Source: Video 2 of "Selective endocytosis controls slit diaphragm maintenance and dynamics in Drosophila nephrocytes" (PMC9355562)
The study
The authors use garland cell nephrocytes of Drosophila larvae, podocyte-like cells that form slit diaphragms, to study how the slit diaphragm protein nephrin (fly Sns) behaves over time and what endocytosis does in its upkeep.

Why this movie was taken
It is part of the basic description of unperturbed cells, with no RNAi or drug. Superfolder GFP was inserted at the C-terminus of the endogenous nephrin (sns) gene, so green reports nephrin. The nephrocyte was dissected from a larva and filmed alive ex vivo in Schneider's medium with 1% low-melting agarose, on a laser scanning confocal microscope with electronic autofocus. Single panel, one cell in cross section; a companion movie shows a tangential (surface) section. Scale bar 5 µm. The printed clock runs from 00:00 to 01:00. The caption says the stamp gives minutes and the text says imaging lasted up to 1 h, so it is probably hours:minutes, but this is not stated outright. The frame interval is not given.

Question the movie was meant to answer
How is nephrin-GFP distributed at the edge and in the interior of the cell, and does this change during the recording?

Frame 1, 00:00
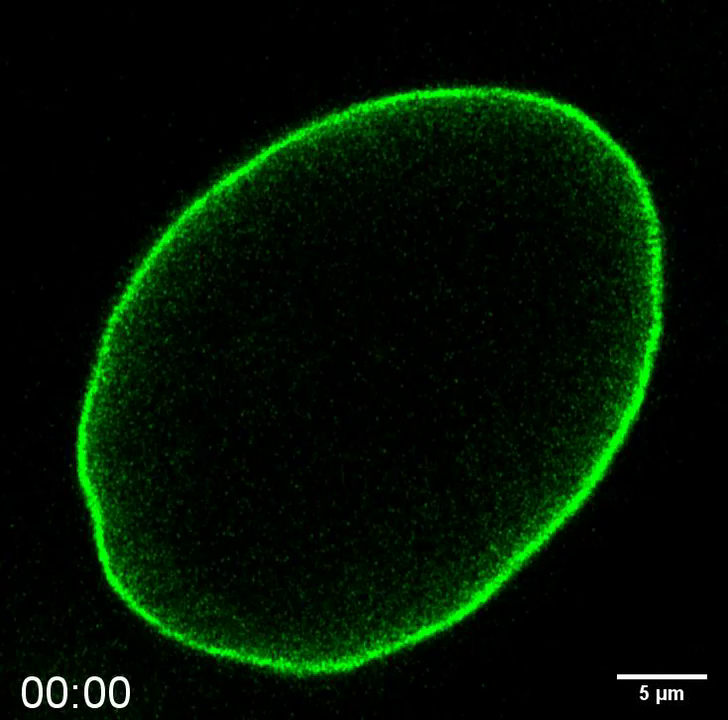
The garland nephrocyte is a filtering cell that clears proteins from the larval hemolymph. In other work, its plasma membrane folds inward into a shallow labyrinth of channels. Slit diaphragms, built from Sns (nephrin) and its partner Kirre (Neph1), bridge the channel mouths beneath a basement membrane. Filtered cargo enters the channels and is endocytosed along their walls. The same uptake machinery could remove nephrin from misplaced or old sites, while recycling or new synthesis returns it. Because the GFP sits on endogenous Sns, this recording can show whether the total nephrin pool visibly shifts between surface and interior in an unperturbed cell. A steady signal would not rule out turnover, since balanced removal and return would look the same.

At the start, the cell holds most of its detectable nephrin at the surface, in a thin, unbroken line around the whole circumference. Individual diaphragms are probably packed too closely to separate in cross section. Just inside, a weak haze fades toward a nearly empty centre, with no distinct nephrin-rich vesicles. That haze may include nephrin in channels or small endosomes, but out-of-focus light from the curved surface could also produce it. The smooth, closed outline suggests that the cell survived dissection intact.

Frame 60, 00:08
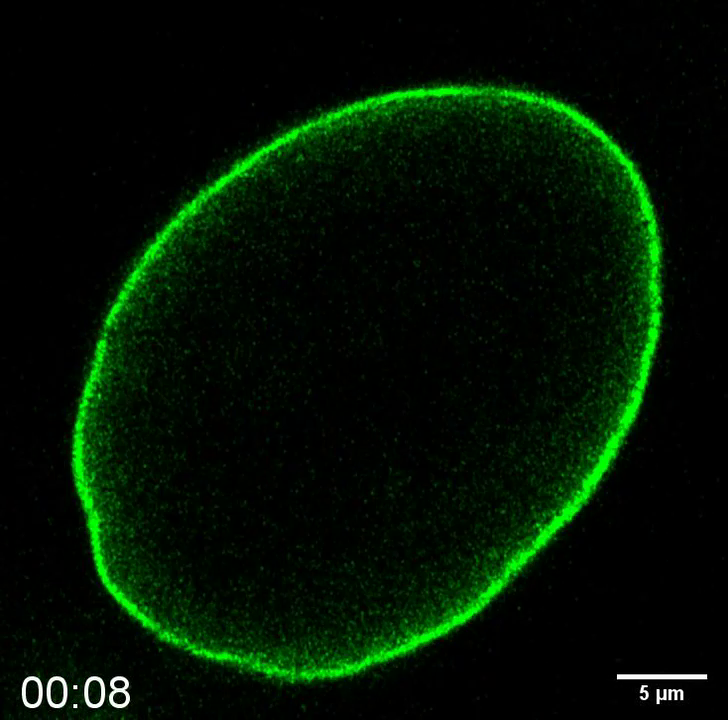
The nephrocyte keeps its nephrin at the surface over this interval, about eight minutes if the clock reads hours:minutes. The cortical line stays continuous and similarly bright, with no lasting gap and no patch breaking away, and the haze beneath it neither spreads nor deepens, so the cell shows no net shift of nephrin into its interior.

That fits diaphragms anchored by Sns-Kirre binding and cytoplasmic scaffolds, as known from other work. Within the first few minutes, however, a very faint nephrin-positive spot becomes detectable about 1.2 µm beneath the flatter flank, coming and going at one fixed place. It could be a small endosome that stays put or a deeper part of a labyrinth channel; nothing is seen to carry it from the surface or toward the centre. Smaller carriers could still move nephrin, too dim or brief to stand out from the noise.

The cell's outline bulges outward by 0.3 to 0.4 µm at its lower side, while the opposite side stays nearly still. Slight swelling or relaxation in the medium could do this, as could a small change in focal plane, and the nephrin line remains unbroken there.

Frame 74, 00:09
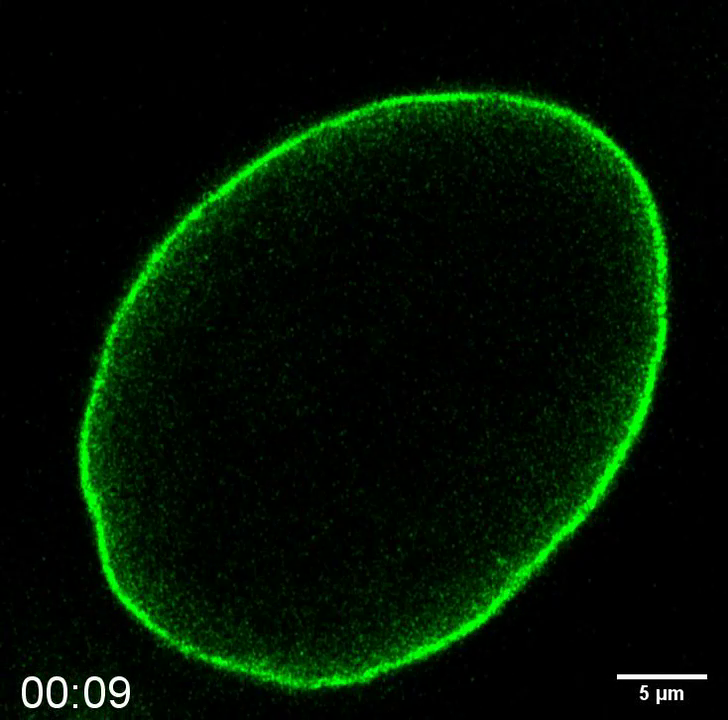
The nephrocyte still holds its nephrin at the surface, with no net movement inward over this short interval (about a minute if the clock reads hours:minutes). The nephrin line stays continuous and about as bright, and the haze beneath it keeps its depth. The whole cell shifts by roughly half a micrometre with little change of shape, so this is passive drift in the agarose or of the stage rather than active movement.

The faint nephrin-positive spot 1.3 to 1.5 µm beneath the flatter flank remains at the same place relative to the membrane and travels with the cell. Its brightness wavers, but it recurs at one site in successive images, so it is unlikely to be random noise. A small endosome held in the cortex could look like this, as could the deep end of a labyrinth channel that carries some nephrin. It moves neither inward nor outward, so it does not show endocytosis. Nephrin turnover, if under way, is probably balanced or too sparse to resolve here.

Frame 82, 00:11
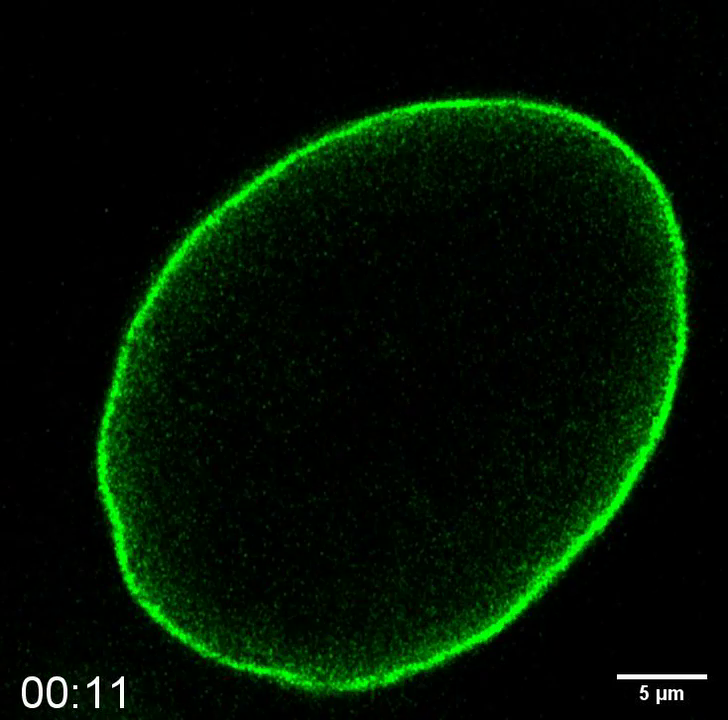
The nephrocyte keeps its nephrin at the surface while the whole cell is carried sideways by about 1.1 µm, mostly in the second half of the interval. Opposite edges move together and the cell's width barely changes, so this is again passive drift of the sample or stage, now larger than before, and not swelling or crawling. The nephrin line travels with the cell, continuous and about as bright, as expected if the diaphragms are held in the cortex.

The faint spot beneath the flatter flank is dimmer at the end but still present, about 1.3 µm deep, having moved with the cell through the whole shift. Something fixed within the cortex explains that better than a freely moving vesicle, although a parked endosome and a deeper channel cannot be told apart. A slight kink in that same flank smooths out, probably from minor cortical relaxation or a small focal change. The haze beneath the surface neither deepens nor gathers further spots, so no net internalization of nephrin is visible.

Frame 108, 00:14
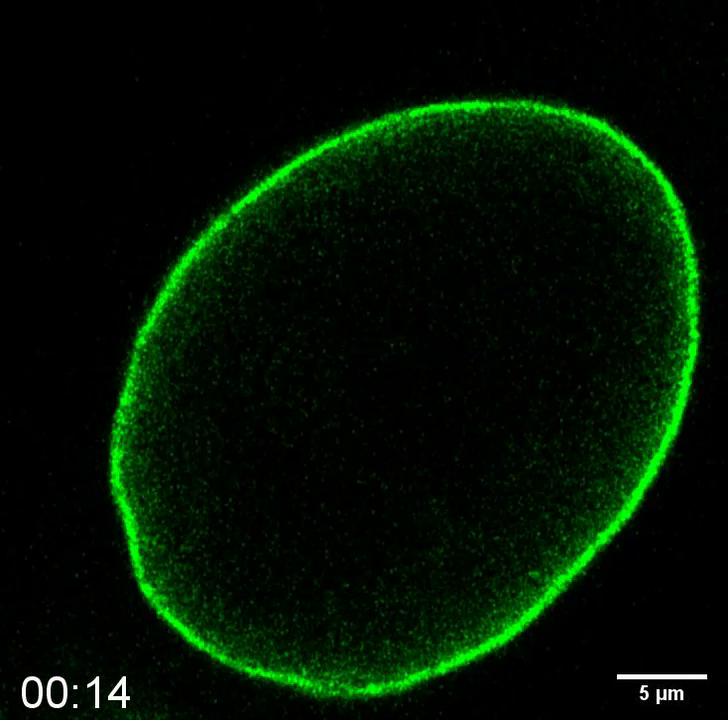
The nephrocyte still keeps almost all its detectable nephrin at the surface, while the faint nephrin-positive spot just inside the flatter flank persists and becomes clearer. It stays 1.2 to 1.4 µm beneath the membrane throughout and keeps its place as the cell drifts. Partway through the interval it looks like a short hook with a faint arm toward the membrane, then like a small bar about half a micrometre long. That shape favours a small infolding or a deeper labyrinth channel carrying nephrin, though the arm is close to the noise and an endosome held near the surface remains possible. It moves neither inward nor outward by a measurable amount, so it shows neither uptake nor return.

Elsewhere the nephrin line stays unbroken and about as bright, and the haze gathers no further lasting spots. The cell is carried about 0.7 µm further by passive drift. Any internalization is therefore too small or too well balanced to visibly deplete the surface pool.

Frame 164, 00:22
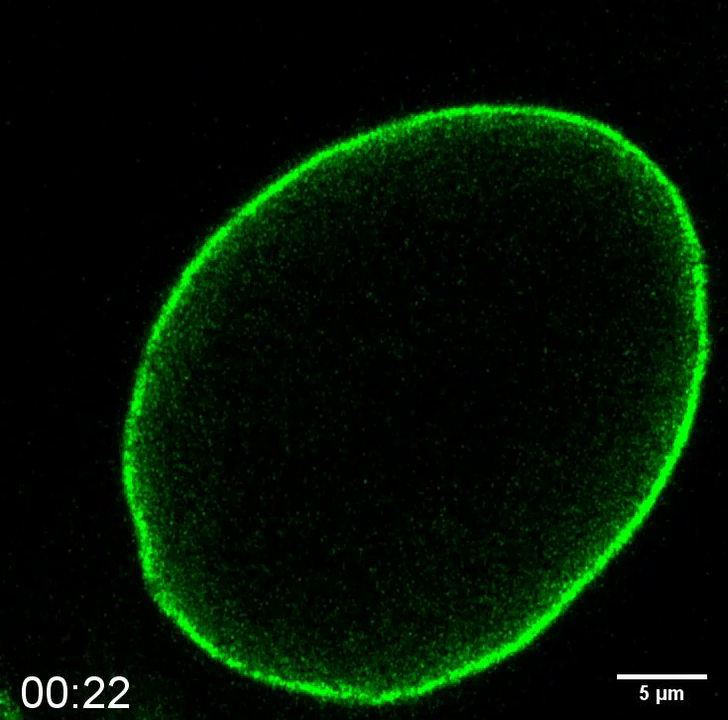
The nephrocyte keeps nearly all its detectable nephrin at the surface, and the faint spot beneath the flatter flank does not develop into a vesicle that can be followed. It fades in place over the first two to three minutes if the clock reads hours:minutes, without first moving inward. A structure leaving the focal plane would look like this, and so would an endosome fusing or losing its cargo.

The cell's cross section becomes slightly rounder: its long axis shortens by about 0.3 µm and its short axis widens by nearly 0.4 µm, with little change in area. Rounding of an isolated cell, slight tilting or a shifting focal plane could each do this. The shallow dent in the lower side flank looks slightly sharper by the end, with the nephrin line continuing through it and no sign of nephrin being pulled inward there.

The cell drifts passively by about 0.7 µm, and a second nephrin-positive edge, probably a neighbouring garland nephrocyte, begins to enter view beside it. The unchanged haze and unbroken surface line again fit a stable or balanced nephrin pool.

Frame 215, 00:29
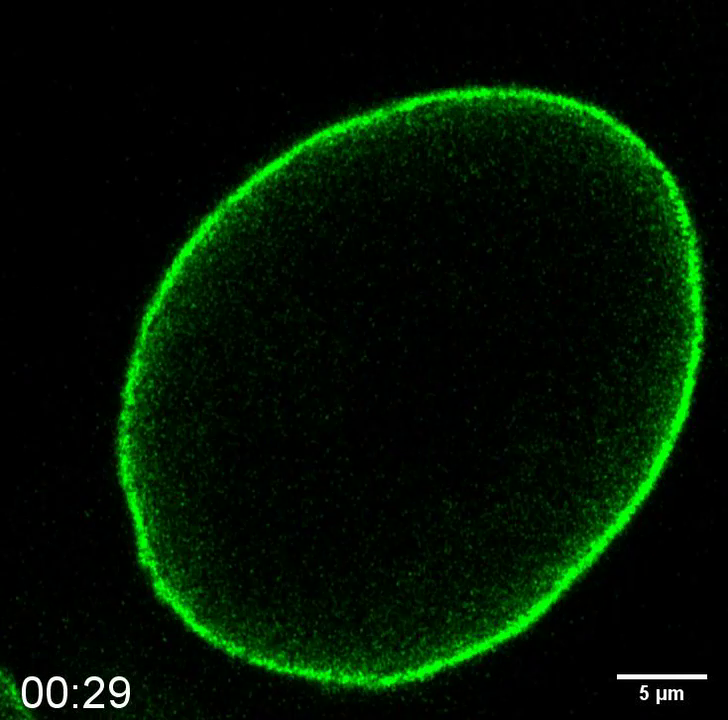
The nephrocyte continues to hold its nephrin at the surface while it is carried about 0.9 µm further, gradually at first and fastest toward the end. Opposite edges shift together and the cell nearly keeps its size. The nephrin-positive edge coming further into view beside it, probably a neighbouring garland nephrocyte, moves the same way. That strengthens the earlier reading of passive drift of the tissue or stage rather than movement by this cell.

A faint nephrin-positive spot is again detectable beneath the flatter flank, about 1.3 µm deep and within roughly 0.3 µm of the earlier one. Reappearing at one site fits a fixed feature such as a deeper channel passing in and out of focus better than separate vesicles, though this remains a guess. It does not move inward. The shallow dent in the lower side flank softens late in the interval, with the nephrin line unbroken through it, which argues against a forming inward pocket.

The haze under the surface keeps its depth. Nearly halfway through the recording, the surface pool shows no visible net loss, so nephrin is either stably anchored or being removed and replaced at matching rates.

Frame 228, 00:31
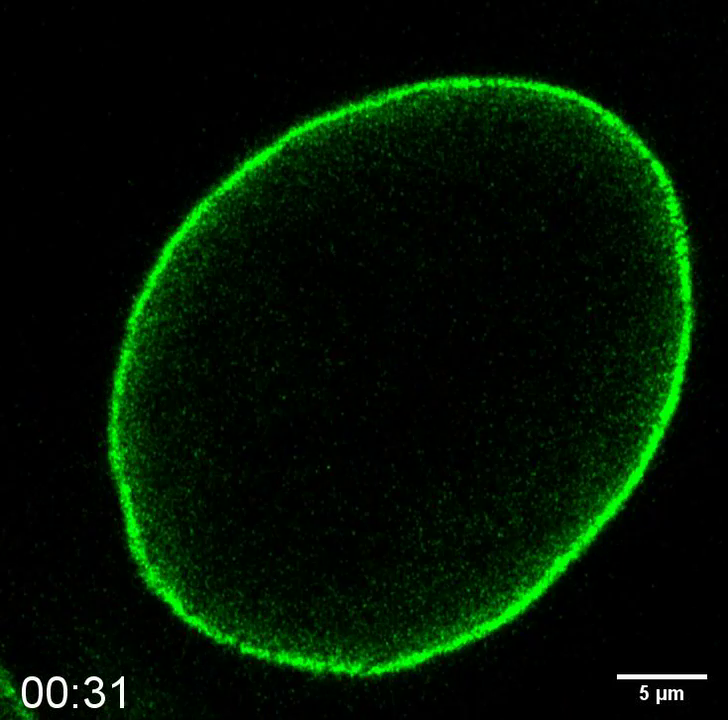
The nephrocyte still keeps its nephrin at the surface as passive drift carries the cell a further 0.8 µm or so, fairly steadily. Its length and width are essentially unchanged, and the neighbouring nephrin-positive edge shifts the same way, remaining partly in view, so there is no sign of swelling or active movement.

The small irregularity in the lower side flank is smoother by the end, while the upper flank looks slightly flatter. Minor cortical relaxation or a slightly different focal plane could explain both, and the nephrin line stays unbroken through each, with no pocket left beneath.

No nephrin-rich vesicle can be followed, and the haze under the membrane varies no more than the noise. Halfway through, the surface pool shows no visible net loss. That fits stable anchoring or matched removal and return, which total nephrin-GFP signal cannot tell apart.

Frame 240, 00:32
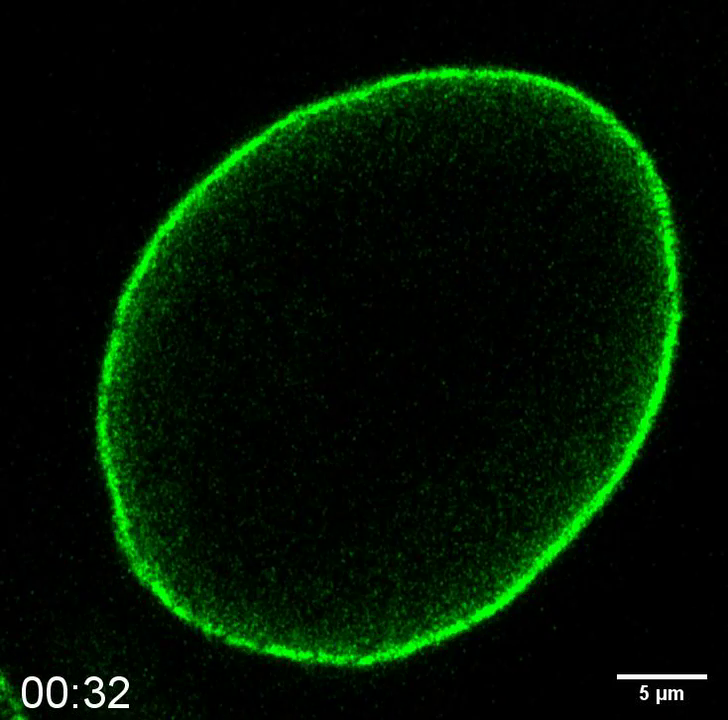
The nephrocyte again holds its nephrin at the surface, with no visible net movement inward during this short interval, about a minute if the clock reads hours:minutes. The cell is carried a further 0.9 µm or so at a fairly even pace. Its length and width stay the same, so this is still passive drift, and the nephrin line travels with it unbroken and about as bright.

The slight irregularity in the lower side flank is faintly visible again, after looking smoother in the last note. Because it comes and goes without a nephrin-rich pocket or spot forming beneath it, it is more likely a small fold of the cortex seen at slightly different focal depths than a lasting relaxation.

The haze beneath the membrane keeps its depth, and no vesicle can be followed. The surface pool is therefore steady on this timescale, though matched endocytosis and return could still be hidden within it.

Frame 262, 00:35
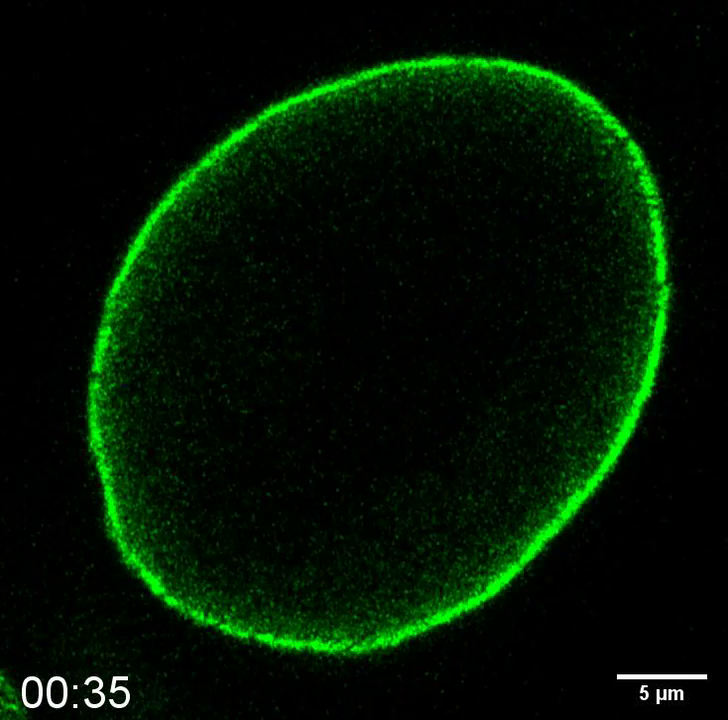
The nephrocyte keeps its nephrin at the surface, with no visible net movement inward over about three minutes if the clock reads hours:minutes. The cell is carried about 0.9 µm further, slowly and fairly steadily, while its length and width change by less than 0.2 µm. The edge of the probable neighbour shifts the same way, so this is still passive drift.

The nephrin line travels with the cell, unbroken and about as bright. It looks slightly broader and grainier on the upper side flank, probably because the membrane there is cut at a slant, and no pocket or vesicle separates from it. The slight irregularity in the opposite lower flank persists without a spot beneath it.

The haze keeps its depth. Nephrin therefore remains either stably anchored or replaced as fast as it is removed.

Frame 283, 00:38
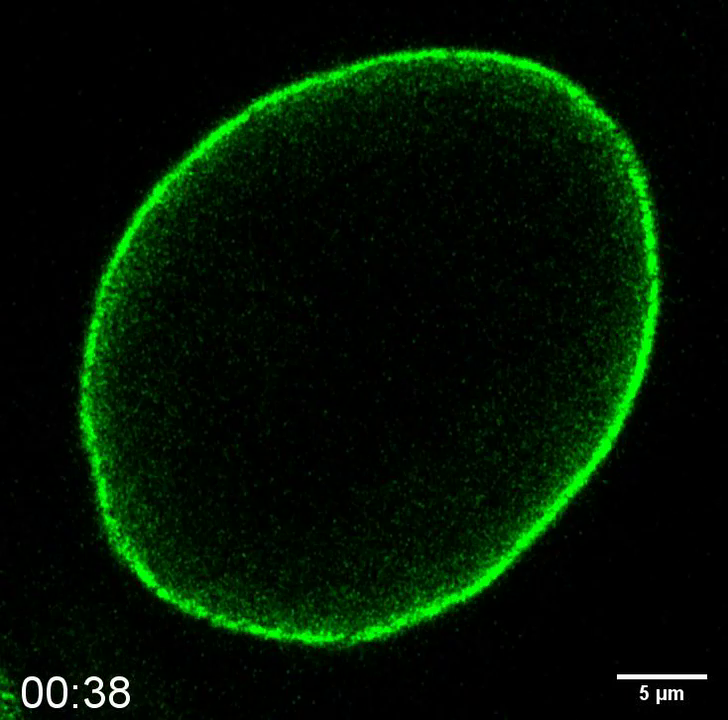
The nephrocyte keeps its nephrin at the surface, with no visible net movement inward over about three minutes if the clock reads hours:minutes. The cell is carried roughly 0.7 µm, a little at each step and slightly faster around the middle of the interval. Opposite edges shift together and the cell's size is nearly unchanged, so this remains passive drift rather than swelling or active movement.

Along the lower flank facing away from the probable neighbour, the nephrin line stays smooth, unbroken and about as bright, and the haze beneath it sheds no spot that can be followed inward. The slight irregularity in the opposite lower flank also persists without a pocket forming, and the line on either side of it looks only a little grainier, probably from a slanted cut through the membrane.

The surface pool is therefore still steady, whether nephrin is held in place or removed and returned at matching rates.

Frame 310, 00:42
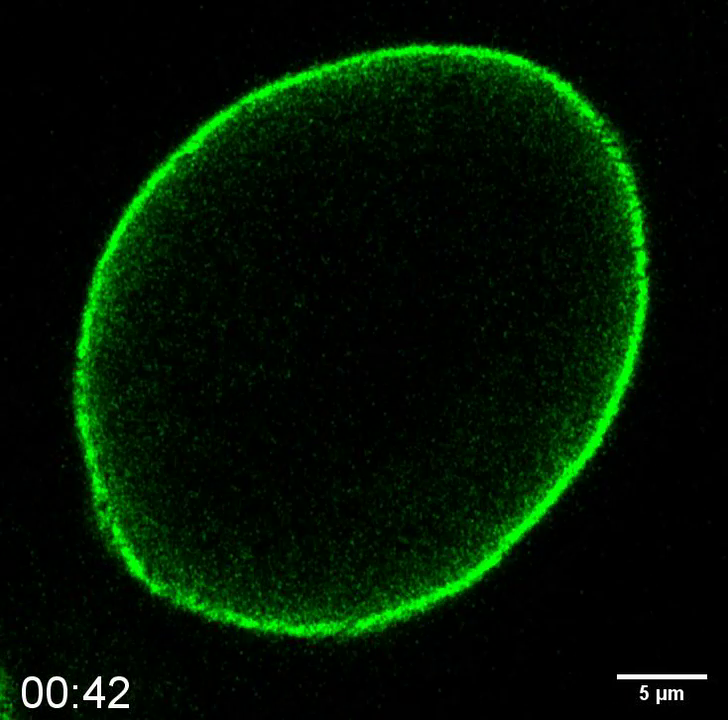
The nephrocyte keeps its nephrin at the surface, with no visible net movement inward over about four minutes if the clock reads hours:minutes. The nephrin line stays unbroken and about as bright around the circumference, and no spot leaves it along the lower flank facing away from the probable neighbour, where the haze keeps its depth.

The cell is carried about 0.6 µm, half of it in the last step. This time its far and lower edges move more than the opposite ones, so the cross section ends about 0.4 µm narrower and its area falls by just over 1%. A small change in focal plane explains this best, since the line also turns more ragged on the upper side flank, as expected where curved membrane is cut at a slant. Slight shrinkage cannot be excluded.

That raggedness may partly reflect the uneven spacing of diaphragms or channel mouths, but it does not show nephrin being removed. The surface pool remains either anchored or replaced as fast as it is lost.

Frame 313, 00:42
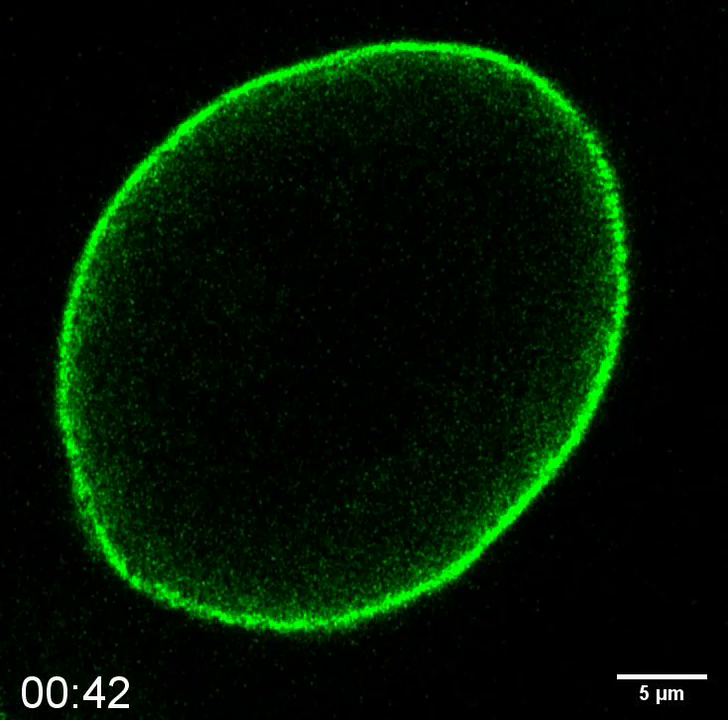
The nephrocyte keeps its nephrin at the surface while passive drift suddenly speeds up. The clock still shows the same reading, so within one clock unit (under a minute if it reads hours:minutes) the whole cell is carried about 1.1 µm, with opposite edges moving together. The edge of the probable neighbour almost leaves view in the same direction. This again points to the tissue or stage moving, and any further narrowing of the cell is too slight to call shrinkage.

The nephrin line travels with the cell, unbroken and about as bright, and neither a spot nor a deeper haze appears along the lower flank. So brief an interval says little about slow turnover.

The upper side flank remains finely beaded. Because the beading was already there while the cell was nearly still, and the two sides of the cell show no shared sideways jitter line by line, motion during scanning is not its main cause. Closely spaced diaphragms cut at a slant explain it better.

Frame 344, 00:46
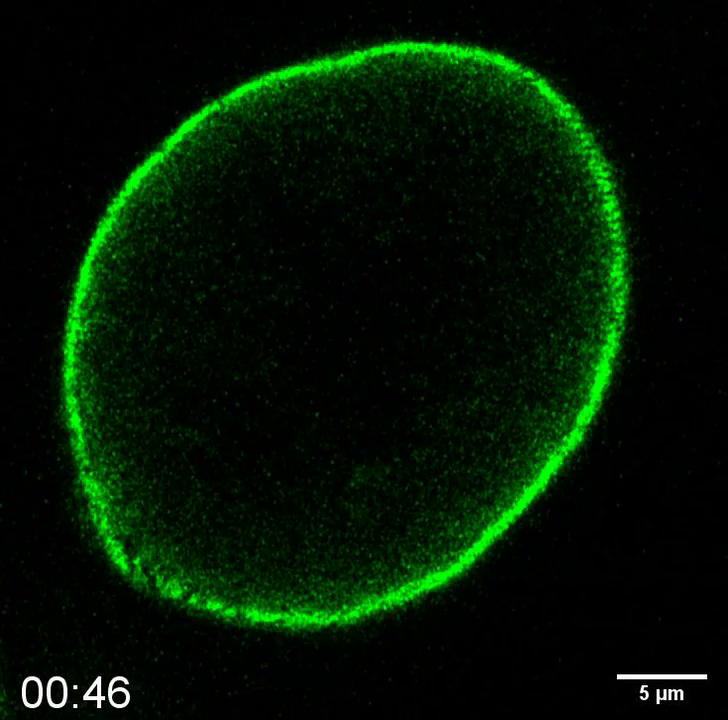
The nephrocyte keeps its nephrin at the surface, but at the lower corner facing the probable neighbour the line resolves into short nephrin-rich strands with dim gaps between them, developing mainly in the second half of the interval. The upper side flank is also more distinctly beaded. In other work, slit diaphragms form fingerprint-like rows in surface views and dots in cross section (PMC12489029), so the strands are probably such rows cut at a slant. The cross section narrows by roughly 0.5 µm, and the line broadens and dims slightly. Signal also rises a little both deep inside the cell and just outside its edge. Blurred light from a wider level of the cell explains that pairing, which favours a focal plane moving off the widest level over shrinkage or uptake.

The cell drifts by about 0.7 µm, then back by slightly more. The strands and beads keep their places along the cortex meanwhile, so scanning motion does not explain them.

The opposite lower flank stays continuous. A faint patch deep in the cell at the end is too close to noise to call a vesicle. No net internalization is evident.

